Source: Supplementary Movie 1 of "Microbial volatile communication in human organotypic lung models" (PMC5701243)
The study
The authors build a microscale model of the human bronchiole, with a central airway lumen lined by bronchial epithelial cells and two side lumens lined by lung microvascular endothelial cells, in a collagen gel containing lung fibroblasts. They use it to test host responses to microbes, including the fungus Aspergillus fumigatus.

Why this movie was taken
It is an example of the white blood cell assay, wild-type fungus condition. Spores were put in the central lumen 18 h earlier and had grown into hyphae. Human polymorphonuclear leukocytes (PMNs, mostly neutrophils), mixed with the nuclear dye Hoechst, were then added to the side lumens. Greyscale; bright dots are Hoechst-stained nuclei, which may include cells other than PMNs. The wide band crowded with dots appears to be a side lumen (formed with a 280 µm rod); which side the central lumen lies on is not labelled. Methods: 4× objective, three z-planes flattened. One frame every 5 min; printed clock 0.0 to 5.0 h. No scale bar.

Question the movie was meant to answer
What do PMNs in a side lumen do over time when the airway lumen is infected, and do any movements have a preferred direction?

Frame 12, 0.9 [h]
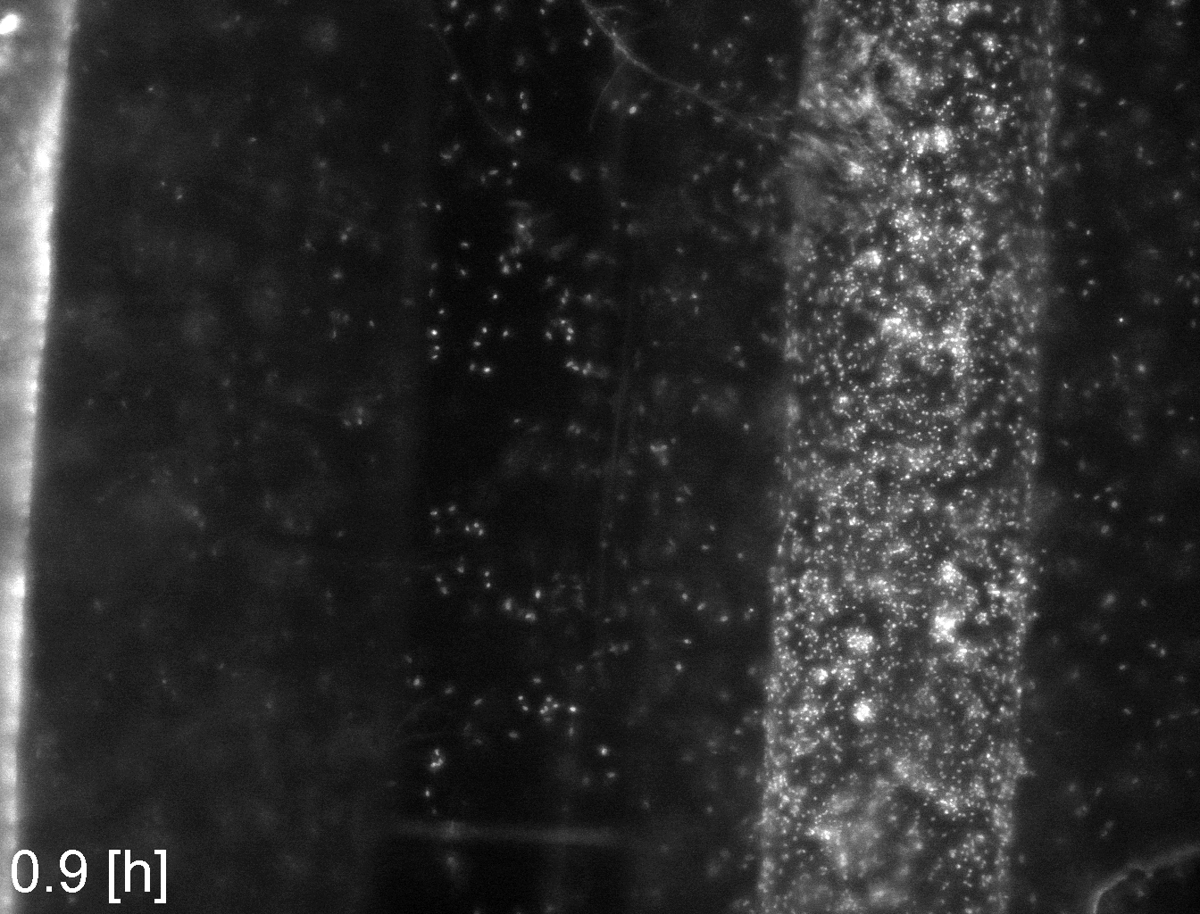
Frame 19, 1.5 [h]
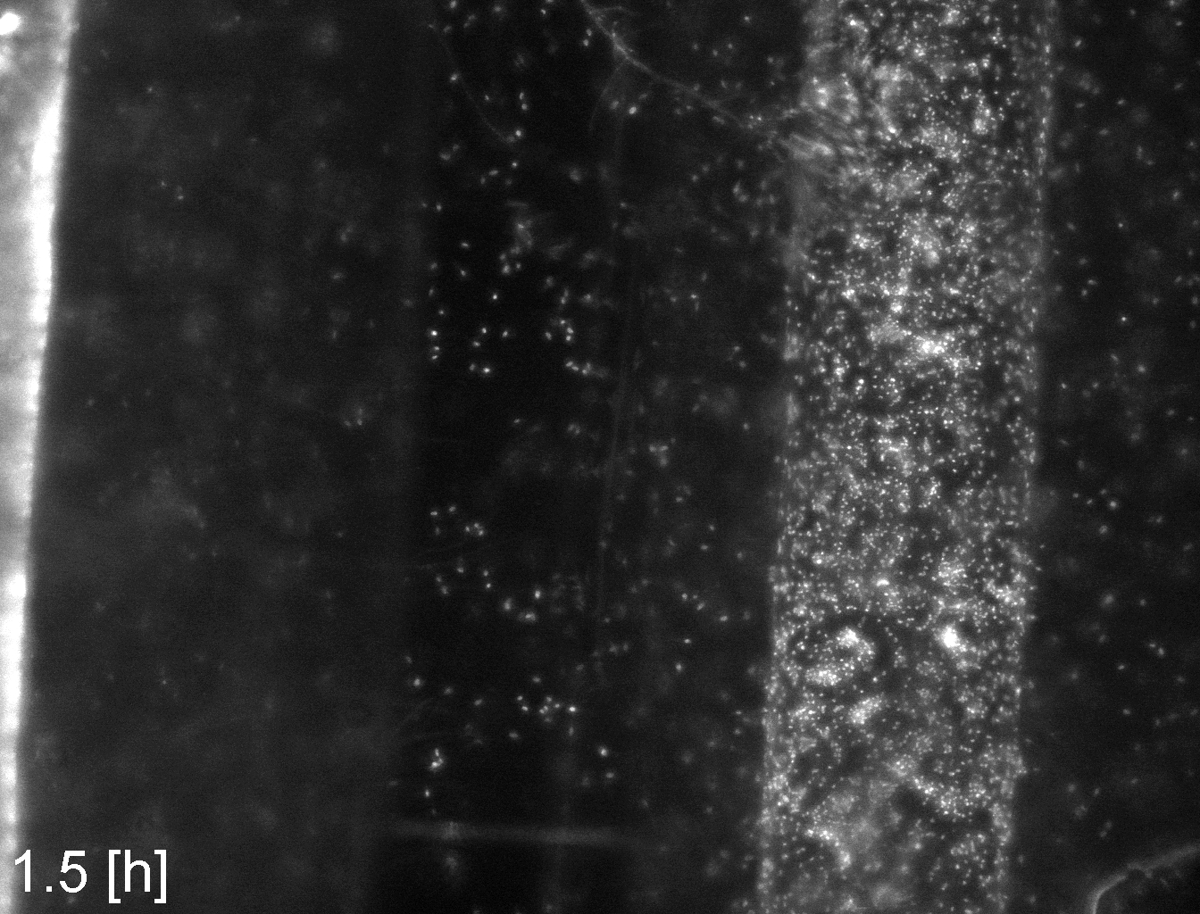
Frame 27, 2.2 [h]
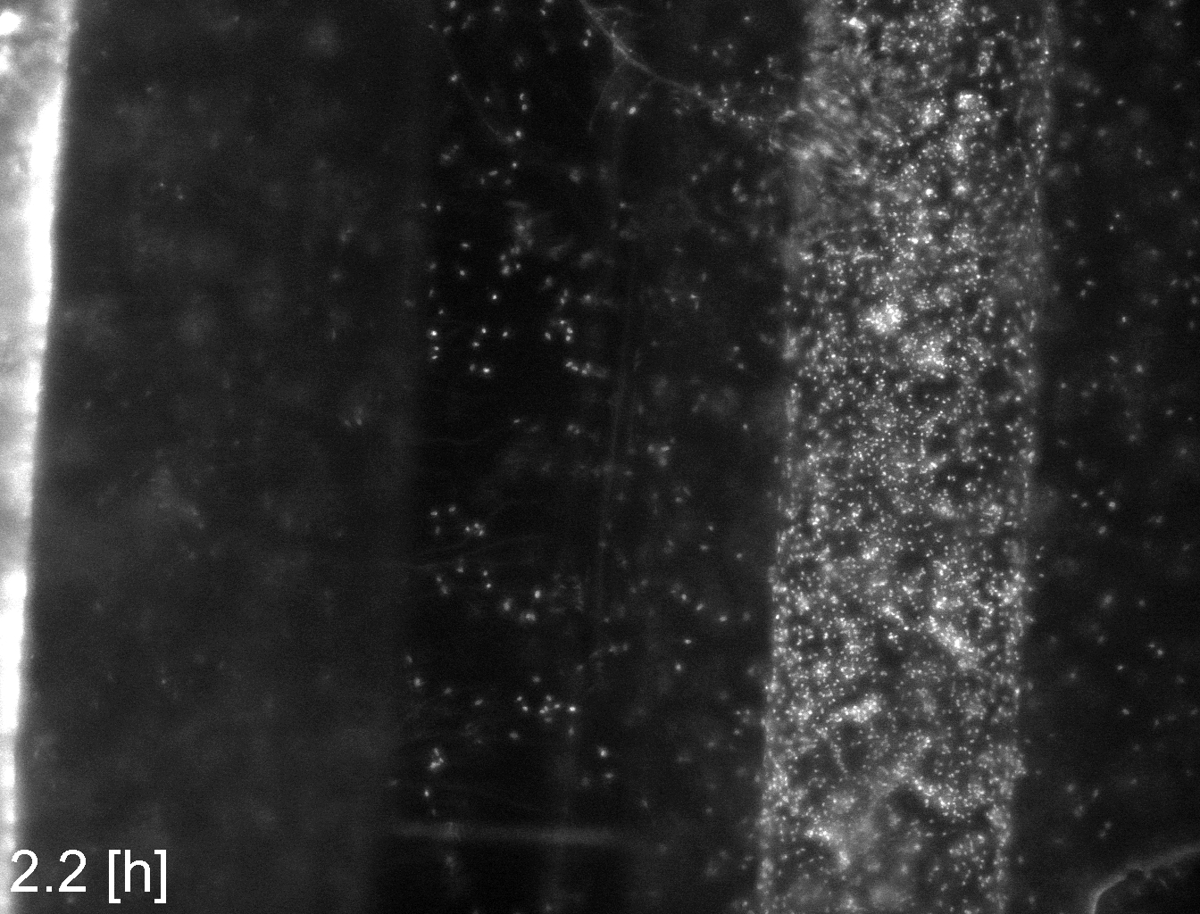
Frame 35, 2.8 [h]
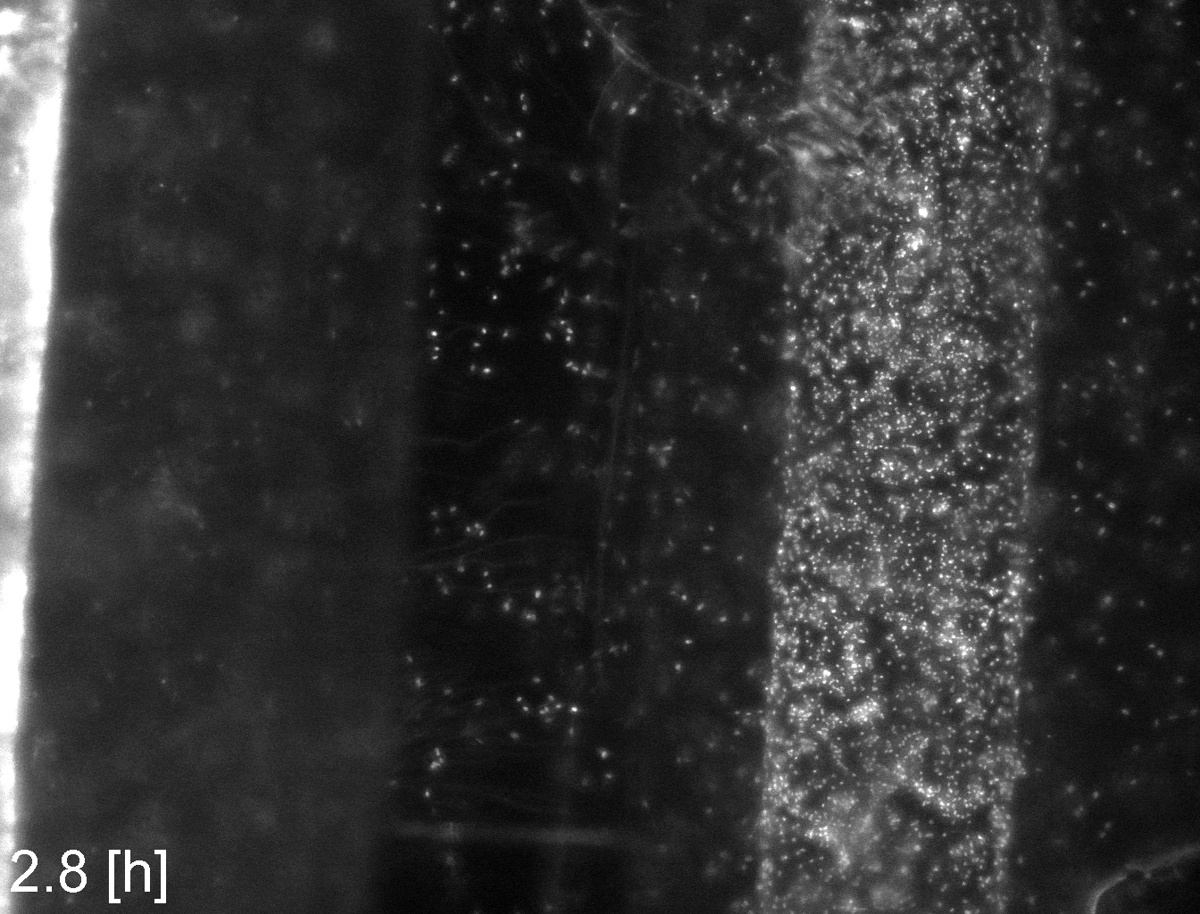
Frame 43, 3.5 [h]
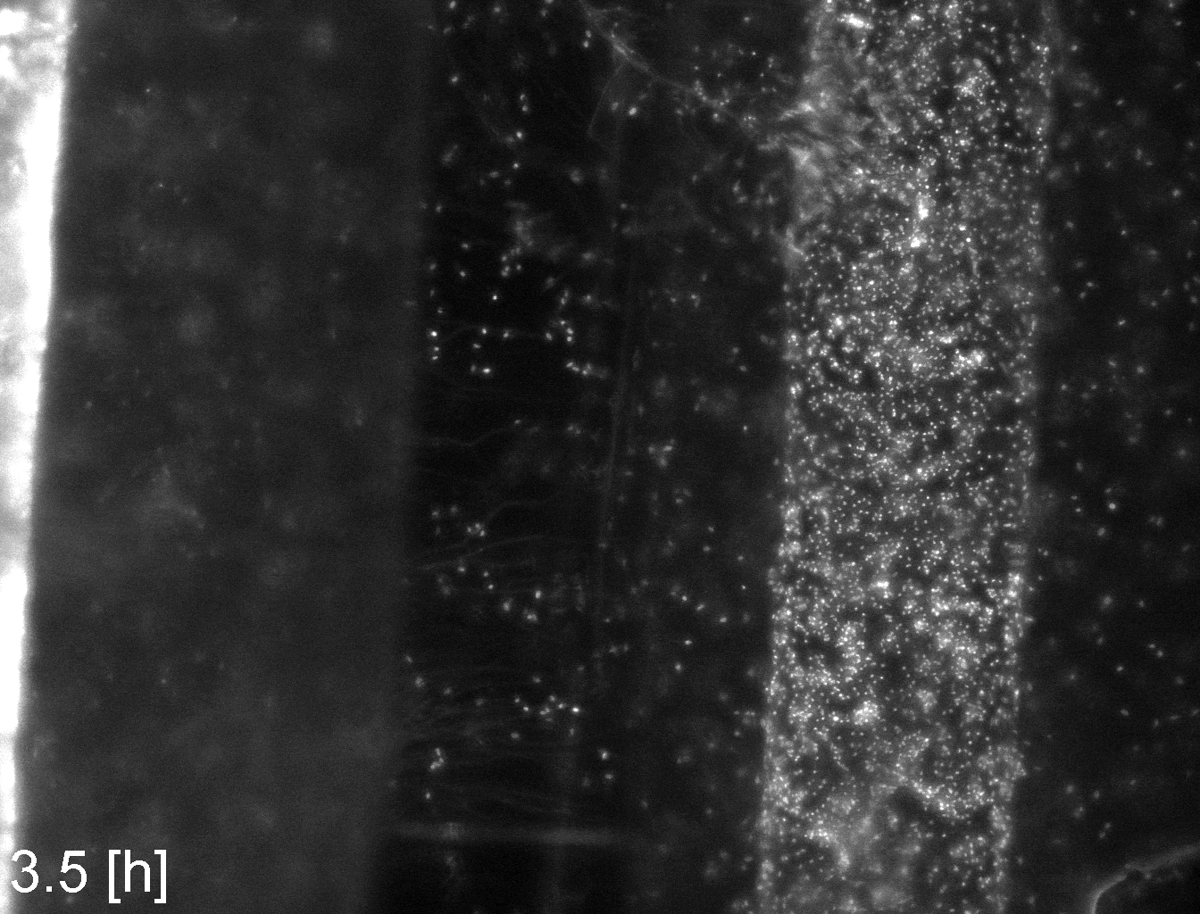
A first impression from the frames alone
PMNs leave through one gateway although hyphae advance toward a long stretch of the same wall. Seen: extra nuclei appear outside the lumen beside the end of the branched filament from about 0.75-1.0 h and reach about twenty by 2.7 h. No comparable group forms on the opposite side or farther along the same wall. Established: diffusible attractants from an infected airway would be expected to recruit along a broad front. Inference: exit may need a local event, such as a hypha piercing the endothelium, a steep gradient or a physical track. It may not reflect chemotaxis to the airway as such. One site in one movie cannot choose between these.

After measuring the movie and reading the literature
White blood cells gather at one exit site
In one movie of one mould-infected lung-on-a-chip, the only clear build-up of white blood cells outside the model blood vessel was where a fungus-like filament already reached its wall, though a few cells probably left elsewhere and the cause was not tested.

This is one site in one device, with no independent movie and no uninfected control: Movie 2 is a crop of the same place. Cause cannot be tested here.

What is seen is a local build-up of small bright nuclei outside the vessel-like lumen, beside the end of a branched filament at the upper airway-facing wall. A strict count of spots in places dark at the start finds 6 of 9 new spots at this site at 2.7 h and 10 of 17 near 5 h. The same count run backward in time finds 0-2 there, while the rest of the field gives 7 forward against 5 backward near 5 h. Hence this is the only build-up clearly above the control. A looser count gives 17 of 28 at 2.7 h but 16 of 36 at 5 h, so I do not claim that most cells leave here throughout. The first reader's twenty becomes 6-17 depending on criterion.

'One gateway' is too strong. Moving nuclei appear farther down the same wall and on the opposite side, although some may be fibroblasts.

The supposed contrast with a broad fungal front also weakens. The branched filament reaches the wall in frame 1, whereas other visible hyphae stay roughly 0.15-0.2 mm short at 5 h; depth could hide some tips. New nuclei lie near the filament early (median 9-15 px, against 42 px for old nuclei) but spread later to 25-29 px. Recruitment by fungus already at the wall is the simplest inference, about even odds. I first thought that the filament was inert; a corrected measurement shows new segments near its branch tip and below it, although the tip segment may be another hypha crossing. The wall is streaked from the start and becomes funnel-like, so a mechanical breach remains a serious rival. The paper's dextran barrier test had no fungus.

The paper shows this very site in Fig. 3c and says that neutrophils reach and stay at hyphae. Fig. 3d and Supplementary Fig. 4 plot only which side cells leave, not where along the wall. Its example panel comes from an unusual contact point; that does not count against the nine-device average.

The nearest paper opened outside the source describes exit hotspots beside perivascular mast cells; others tie hotspots to endothelial features. What is left as new is only the coincidence of an exit cluster with a filament at the wall, needing exit maps, labelled fungus and a leak marker in many devices.

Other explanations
1. Physical breach or track at the wall: about 0.3. FOR: wall streaked at f1, streaks converge on the filament and become funnel-like. AGAINST: 61-70% of new spots lie on the filament's upper side and they spread with time, so it is not a strict track. No leak or VE-cadherin signal; Supplementary Fig. 2 tests barrier only without fungus. May act together with the best explanation.
2. Ordinary endothelial hotspot with a coincidental filament: about 0.15. FOR: hotspots exist in monolayers without fungus, and with one site coincidence cannot be excluded. AGAINST: close overlap with the filament.
3. Artefact for the cluster (drift, focus, brightening): below 0.05. FOR: counts depend on the criterion (6-17 at f33). AGAINST: forward far above reversed and arrivals visible. For the sparse spots elsewhere, turnover is a serious explanation (7 against 5 at f60).
4. Neutrophil swarming after a first arrival: an amplifier compatible with 1 or 2 and with the best explanation; not testable.

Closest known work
Nearest outside the source: PMC9672103 (passages opened): perivascular mast cells create neutrophil exit hotspots, commonly more than 3 consecutive cells in one place, about 70% near a mast cell. Same: clustered exit beside a local source outside the vessel. Differs: host cell in TNF-stimulated mouse venules, with perturbation; no fungus.
PMC5701243 (source, opened): same site and migration to hyphae; no exit map.
PMC8437435 (passages) and PMC9827561 (passages): hotspots set by junctional protrusions or uneven ICAM-1; no pathogen.
PMC12256248 (passages): Candida hyphae are potent swarming targets; no vessel.
PMC11251947 (one passage and abstract): infection-on-chip extravasation; no exit map in what I read.
PMC10407253 (search abstract only): first neutrophils promote later exit.
Left as new: only the coincidence, at one site, of an exit cluster with a filament at the lumen wall.

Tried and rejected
- 'Most cells leave here' (my first wording): withdrawn; 17 of 28 at f33 but 16 of 36 at f61 by the loose count.
- 'Filament does not grow' (my first wording): withdrawn; a check shows new segments by the branch tip and below the filament.
- Movie 2 as replicate: rejected, same field.
- Cluster as artefact: rejected by time reversal and registration.
- Exactly one exit: not supported.
- Median ridge energy for the front: uninformative. Automatic tracks inside the cluster: unreliable, link to old nuclei.
- A check returned nothing; rerun as a check.

